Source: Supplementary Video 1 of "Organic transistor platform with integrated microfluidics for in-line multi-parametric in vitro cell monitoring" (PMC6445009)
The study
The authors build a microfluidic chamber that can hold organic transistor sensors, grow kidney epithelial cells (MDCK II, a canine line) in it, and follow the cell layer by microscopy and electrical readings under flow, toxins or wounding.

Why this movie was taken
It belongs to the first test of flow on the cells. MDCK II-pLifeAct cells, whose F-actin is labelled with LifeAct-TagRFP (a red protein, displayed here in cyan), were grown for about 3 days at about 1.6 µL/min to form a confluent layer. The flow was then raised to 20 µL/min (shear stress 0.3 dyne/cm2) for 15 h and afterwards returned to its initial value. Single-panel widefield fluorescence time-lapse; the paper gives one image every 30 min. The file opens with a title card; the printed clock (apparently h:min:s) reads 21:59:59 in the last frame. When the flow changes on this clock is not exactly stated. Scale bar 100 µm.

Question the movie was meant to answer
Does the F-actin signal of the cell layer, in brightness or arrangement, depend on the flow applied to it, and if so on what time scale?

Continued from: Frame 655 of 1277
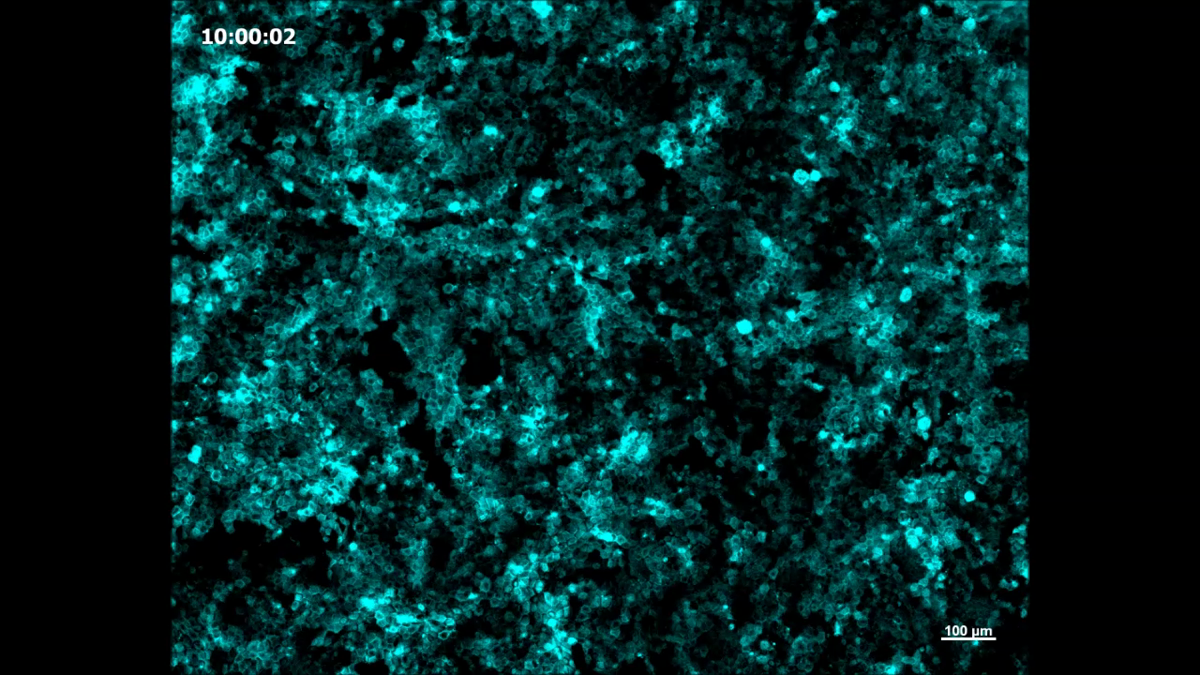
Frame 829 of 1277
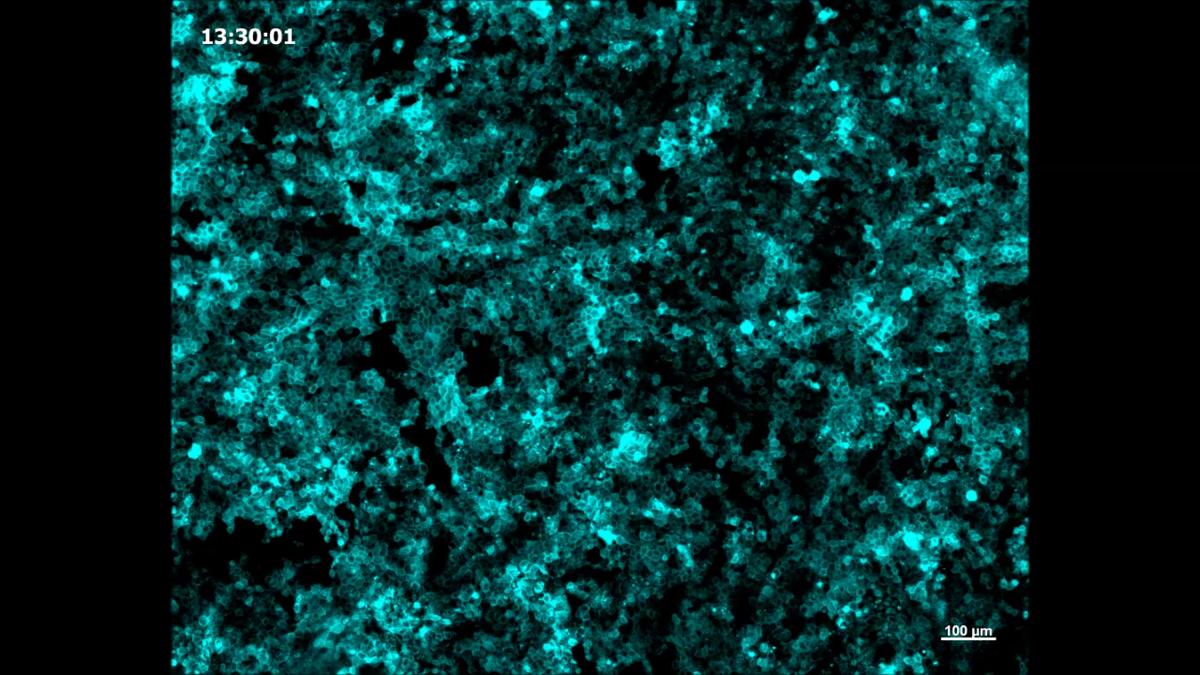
The MDCK II layer loses a little LifeAct-TagRFP signal up to 11:00, about 7%, then jumps by about 15% at 11:30 and climbs on to 13:30, so the rise is uneven and has now lasted about twelve hours. Actin networks can change this fast, but a dip and jump shared by the whole layer could also be a fluctuation in illumination or focus. More cells now meet their neighbours along shared, straight-edged borders, where many looked like separate rings at 10:00. This comes mainly from dim cells between them becoming visible. Borders and interiors rise together, interiors proportionally more, so the gain is not selective for junctional actin belts. Apical actin, cell height and reporter level remain as likely.

Dim neighbours keep filling the network while some bright spots fade, evening out the layer. The polygons still show no common alignment. The main dark areas keep most of their outlines, so cells are not migrating freely into them.

A blurred haze grows near one edge of the layer, probably out-of-plane material, so its brightness should not be read as actin assembly. No sustained reversal is visible, and slow reporter accumulation remains as plausible as a shear response.

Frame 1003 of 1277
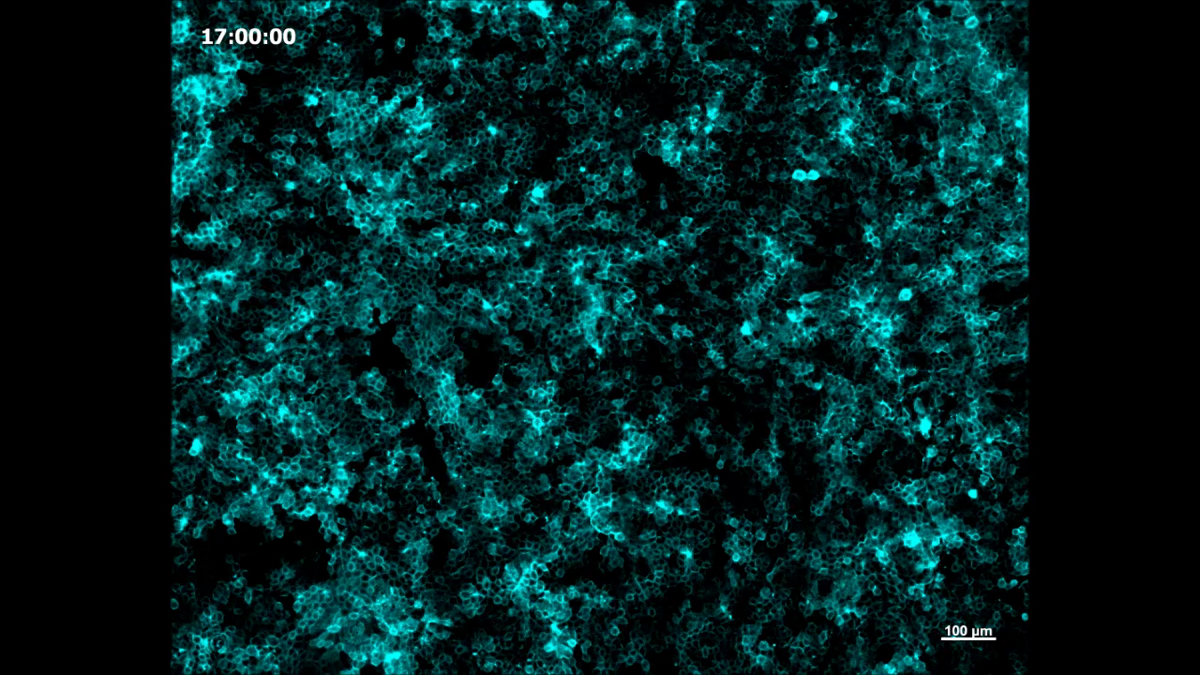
The MDCK II layer stops gaining signal and holds near a plateau from 13:30 to 16:00, with a brief dip of about 7% at 14:30. It then falls, already by 16:30 and further by 17:00, losing about a quarter of its LifeAct-TagRFP signal in that hour. Cell interiors darken across the layer, while thin borders remain and look crisper. This is the first sustained fall. It begins between 16:00 and 16:30, about 15 h after the first rise at 1:30, which fits a step up near that rise and a return to low flow now, though neither step is marked.

TagRFP is a stable protein, so reporter turnover is unlikely to explain so fast a loss. Apical actin may have disassembled, or cells flattened, while junctional belts persisted. Recovery of basal fibres, reported in MDCK cells after shear ends (PMC3446919), would not by itself darken the interiors. Refocusing onto the junctions is a strong alternative, and display clipping could exaggerate dim interiors.

A bright pair of bodies dims slightly and begins to show hollow centres, so it shares some of the change; its saturated cores could hide more. The main dark areas stay in place, so widespread detachment is unlikely.

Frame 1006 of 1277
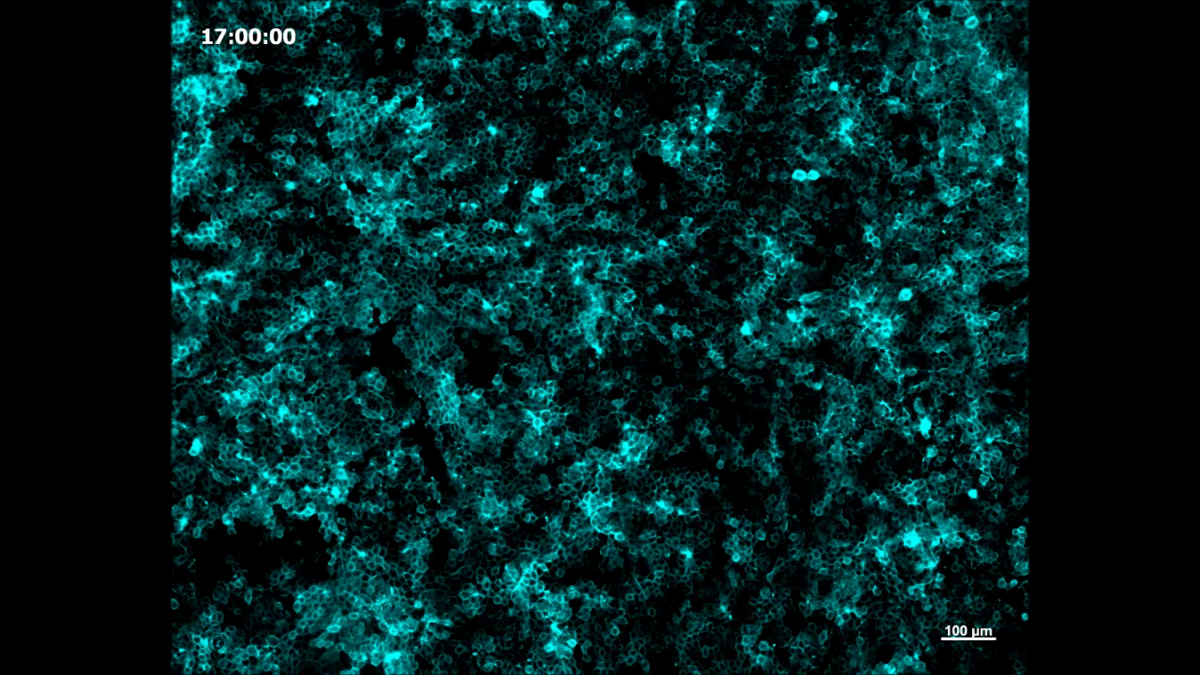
The MDCK II layer shows no change here because the movie is still holding the 17:00 image. No biological time has passed, so this neither supports nor weakens the idea that F-actin began to fall after a return to low flow. The thin LifeAct-TagRFP borders and dim interiors match in every cell that can be followed, so small differences between the frames are not actin dynamics.

The next half-hourly images are the real test. Continued loss from borders as well as interiors would suggest actin disassembly or cell flattening, while a sudden return of interior signal would point to focus.

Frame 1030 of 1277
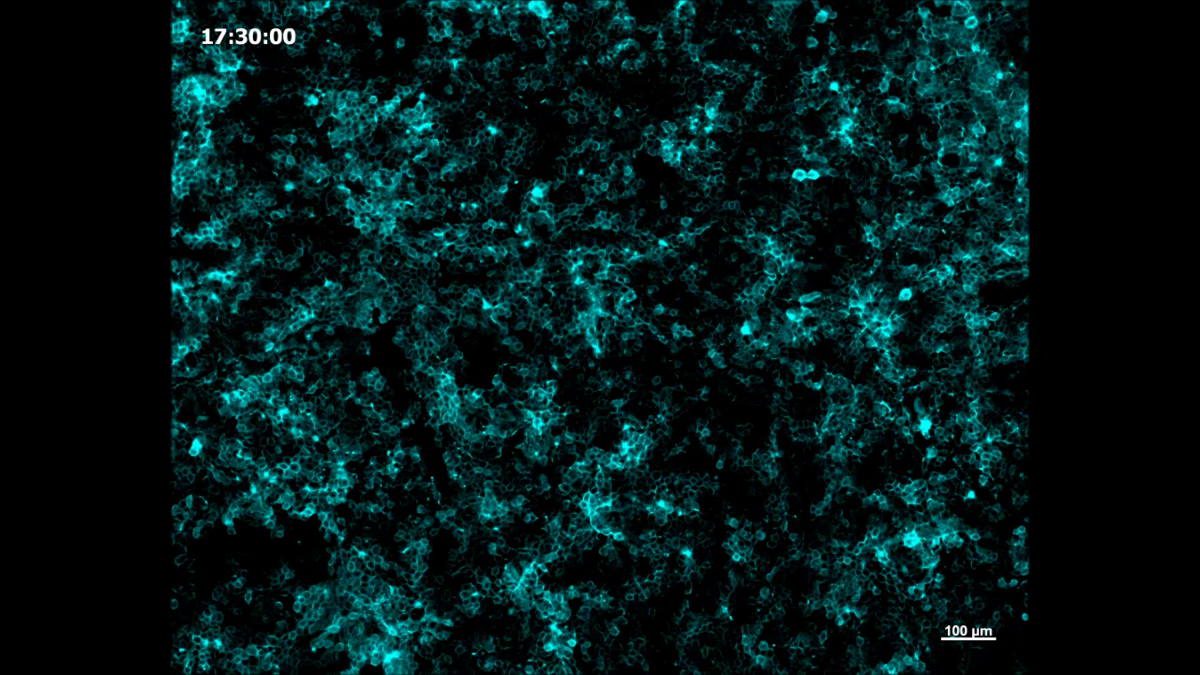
The MDCK II layer loses LifeAct-TagRFP signal faster still, by about a quarter in this half hour, the steepest step so far, and the loss now clearly reaches cell borders as well as interiors. Interiors still lose proportionally more. Bright clusters keep sharp polygonal outlines, while dim neighbours that joined the network during the rise drop out, leaving it patchier again. Surviving borders stay in place, so the apparent widening around some dark areas is probably low expressers falling below the display cutoff rather than cells retracting or detaching.

This weakens the idea of a single refocus onto junctions, which should not be followed by fading of still-sharp borders. Three falls in a row fit net loss of F-actin, perhaps at the apical surface, or cell flattening. A simple drop in contractile tension is less likely as the cause: in MDCK cells, shear lowered stress in the actin network and removing flow raised it again (PMC3446919). TagRFP turnover would probably be too slow. The bright pair of bodies has dimmed further and its hollow centres are plainer, so weaker illumination or exposure remains possible. The timing still suits a return to low flow, but that step is unmarked.

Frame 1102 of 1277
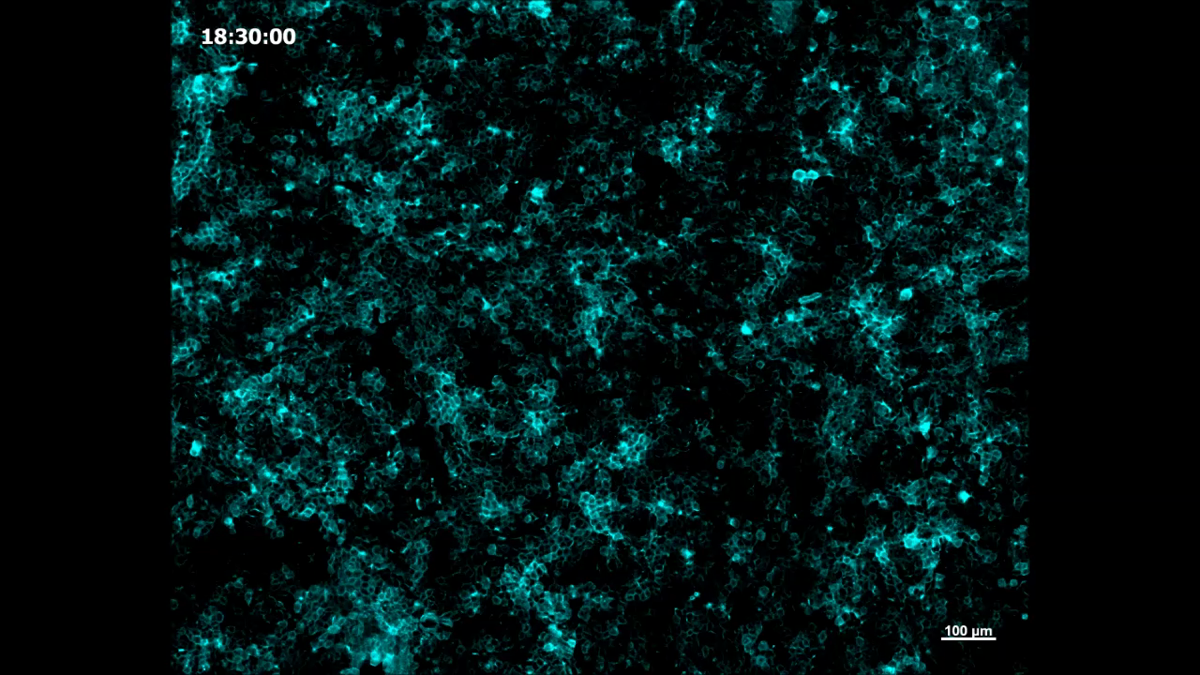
The MDCK II layer goes on losing LifeAct-TagRFP signal, very slightly by 18:00 and more clearly by 18:30, so the fall has now lasted at least two hours. Sheets of moderately bright cells fade to faint outlines, and dim neighbours drop out, while the strongest clusters keep sharp polygonal borders in the same places. The loss comes in unequal steps over hours, with its steepest part already past. That fits a shift in the balance of actin assembly and disassembly, or gradual cell flattening, better than a single focus or exposure jump.

The cells around a small, sharply bounded dark hole keep their positions while they dim, so the layer is not visibly retracting, detaching or closing the hole. The fading also brings no shared cell alignment.

Lower shear may remove a stimulus for apical actin, as shear activates the actin regulator Cdc42 in other kidney cells (PMC5641940), but this is a guess and the flow step is unmarked. Bleaching, falling illumination or slow focus drift could also lower the signal, and display clipping would exaggerate the loss in dim cells.

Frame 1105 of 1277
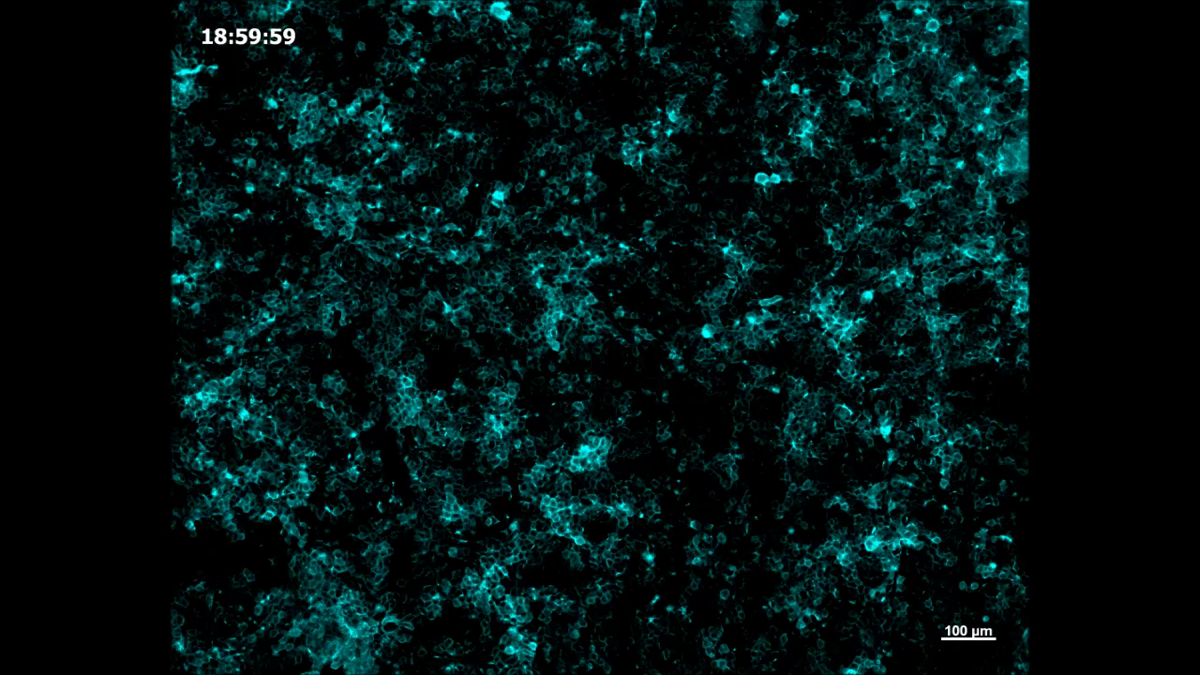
The MDCK II cells keep their neighbours and polygonal borders between 18:30 and 19:00, while the whole layer shifts by about 70 µm. The bright pair of bodies, the strongest clusters and the dark hole all move by the same distance in the same direction. Collective migration would need roughly 140 µm/h, several times the usual speed of MDCK sheets, and would distort cells and gaps. This is therefore almost certainly displacement of the chip or stage, not a flow-driven movement of the epithelium.

Once matched cell by cell, LifeAct-TagRFP still falls by about a tenth, much as in the previous half hour. Strong clusters dim as well but retain sharp borders, and faint neighbours drop out. The F-actin signal is therefore still declining, with no new plateau yet. Cells have left one side of the view and others have entered opposite, so whole-field brightness now samples a slightly different population. A disturbance that moved the chip could also alter focus, making matched cells the safer test of recovery.

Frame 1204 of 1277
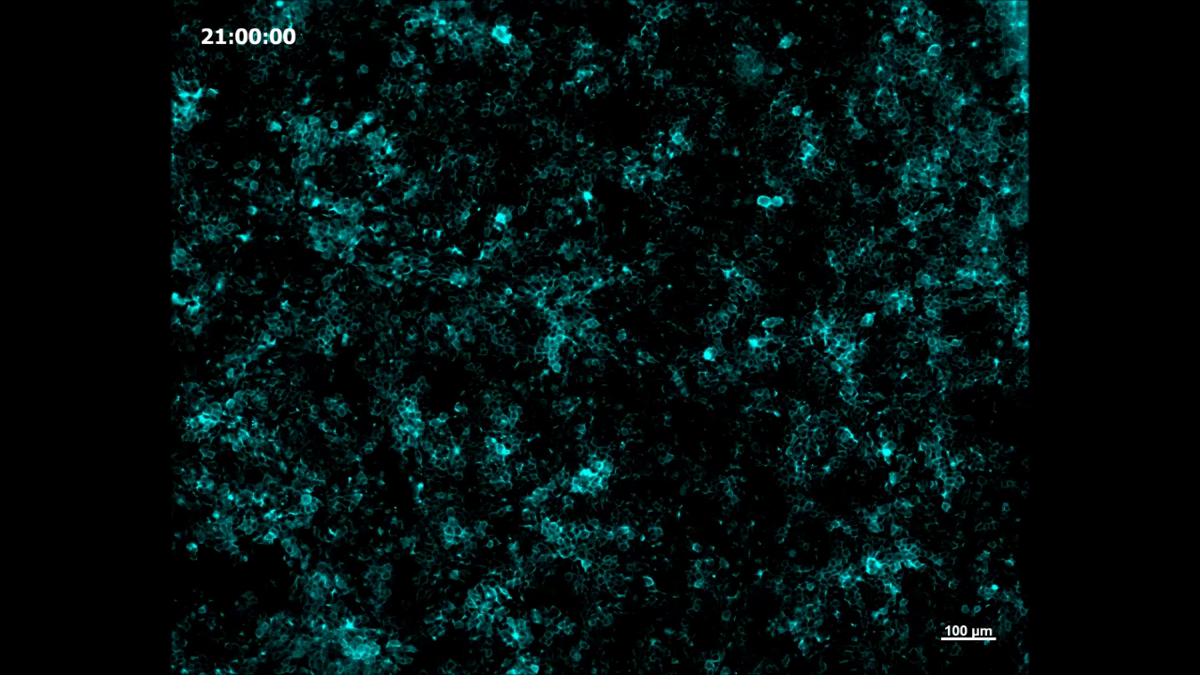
The MDCK II layer loses more LifeAct-TagRFP signal between 19:00 and 21:00, but only about 15% in two hours. Most of that goes between 19:30 and 20:30, and the level then holds, so the loss is far gentler than the steep fall from 16:00 to 17:30. Moderately bright cells thin to broken outlines and many dim neighbours drop out, including some around the small dark hole, so its edge becomes harder to trace. Strong clusters keep polygonal borders and the same neighbours, which argues against detachment or wholesale junction breakdown.

The network remains well above its clock-zero state more than four hours after the fall began, so reversal is only partial. A fast first phase and slow tail would fit actin relaxing toward a lower balance of assembly and disassembly after shear drops, probably with reporter loss adding to the tail. Bleaching alone explains this poorly, because signal rose for hours, presumably under the same imaging schedule. Slow focus drift remains possible, since the whole layer also shifts back and forth for a net 40 µm, again as a rigid sheet rather than by cell migration.

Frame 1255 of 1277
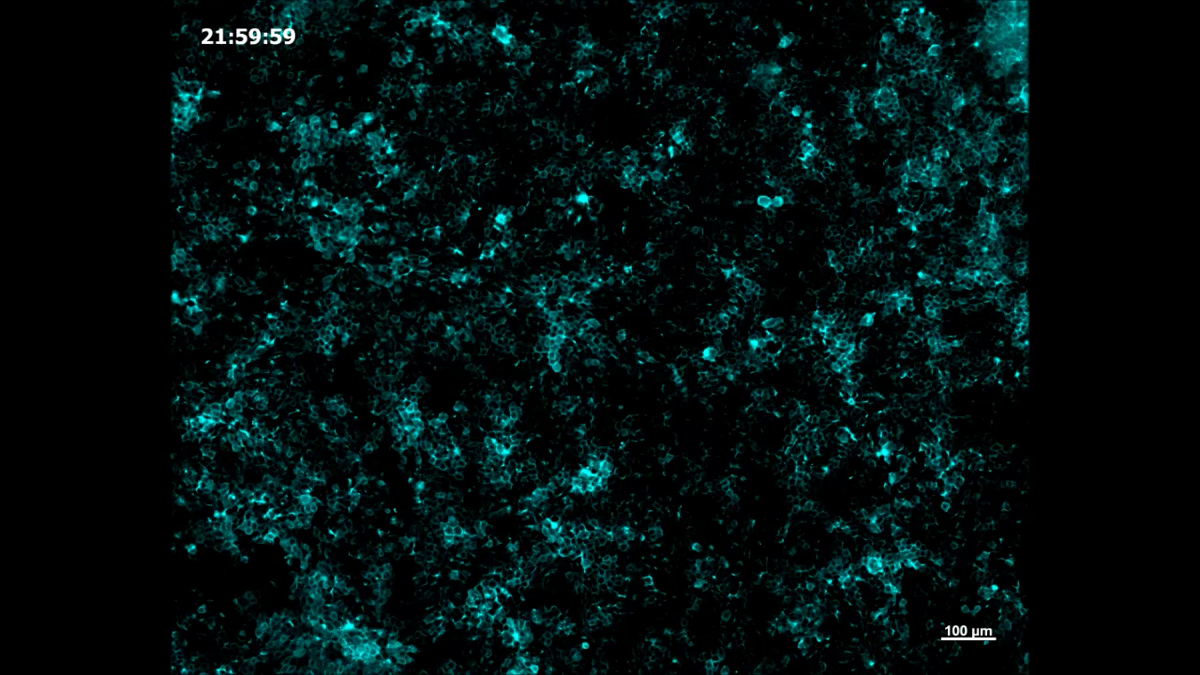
The MDCK II layer changes little in this last hour: LifeAct-TagRFP is steady to 21:30 and about 5% lower at 22:00, with some moderately bright cells thinning to broken outlines, while strong clusters keep their polygonal borders and neighbours. The fall that began between 16:00 and 16:30 has therefore slowed almost to a halt, perhaps as F-actin approaches a new balance of assembly and disassembly. The bright, rounded pair also looks slightly more hollow. Because these bodies stand apart from the junctional network, their fading suggests that bleaching, reporter loss or weaker illumination contributes to the tail.

Over the whole movie, the rise, plateau and partial fall fit a LifeAct-TagRFP signal that responds to flow over hours, mainly in brightness and most strongly in cell interiors, with no shared cell alignment. The network still exceeds its clock-zero state at 22:00, so return to baseline may be slower than the recording, or layer maturation or reporter accumulation may have added a lasting gain. With the flow steps unmarked and no constant-flow layer shown, the movie supports flow dependence but cannot prove it.

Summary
MDCK II cells form a kidney-type epithelium in which F-actin supports cell junctions and the apical surface. Renal epithelia are known to sense flow and can adjust this network over hours. LifeAct-TagRFP shows where filaments lie, but its brightness also depends on reporter level, cell height and focus.

At clock zero only scattered cells and spots are visible. Signal begins to rise at 1:30, clearly by 2:00, as cells brighten in place. Patches of polygonal borders link up by 5:00 and fill much of the layer by 10:00, with borders and interiors both gaining, interiors proportionally more. The rise is uneven, dipping by about 7% up to 11:00, and the layer is near a plateau from about 13:30 to 16:00. By 16:30 interiors are darkening while borders stay crisp; by 17:30 borders are clearly fading too and nearly half the signal is gone. The loss then slows and almost stops after 20:30. At 22:00 about a third of the peak remains, well above the starting state. Cells keep their neighbours and show no shared alignment. Rigid shifts of the whole layer after 18:30 are probably chip or stage movement.

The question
The movie answers the question partly. LifeAct-TagRFP brightness rises over about 12 hours (frames 229 to 829), plateaus, then falls steeply from 16:00 to 17:30 (frames 1003 and 1030) and more slowly afterwards (frames 1102 to 1255). Both rise and fall first show within one half-hour interval, and these intervals lie 15 h apart, matching the stated high-flow period, so flow dependence is likely. Arrangement changes less: interiors fill in during the rise and empty during the fall, leaving crisper borders, without elongation or alignment. Because the flow steps are unmarked, no constant-flow layer is shown and dim signal is clipped, the movie cannot prove that flow is the cause or that F-actin, rather than reporter level, cell height, illumination or focus, changed.

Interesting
1. Cell interiors dim before borders at 16:30, mirroring their larger gain during the rise. Apical actin or cell height may respond more than junctional belts. Earlier work on MDCK cells found that shear dissolves parallel actin bundles, gathers actin at the periphery and lowers stress in the network, all reversed without flow (PMC3446919), so basal fibres alone do not predict this loss. In this study's cytochalasin D movie, signal falls in borders and interiors about equally. Confidence is low to moderate, since refocusing could contribute. Confocal stacks every few minutes around the step down, with a membrane marker, would test it.

2. The rise takes hours, the main fall takes about 1.5 h, and some of the gain remains. Cells may retain a reinforced network, or flow may raise reporter expression, as shear changes the expression of many genes in renal epithelia (PMC5765508). The asymmetry is fairly clear, its cause is not. Phalloidin staining of fixed layers, a soluble TagRFP control and repeated flow cycles would separate these.

3. Dim cells climb severalfold while the brightest clusters hold nearly steady or fade, and sharply bounded dark areas persist for hours, narrowing only partly. Clonal differences in reporter level could explain this, or cells may differ in flow sensitivity; the dark areas may hold unlabelled cells or be unclosed gaps. The pattern is reasonably certain, the cause a guess. Nuclear and ZO-1 staining plus single-cell tracking normalised to a second reporter would tell.

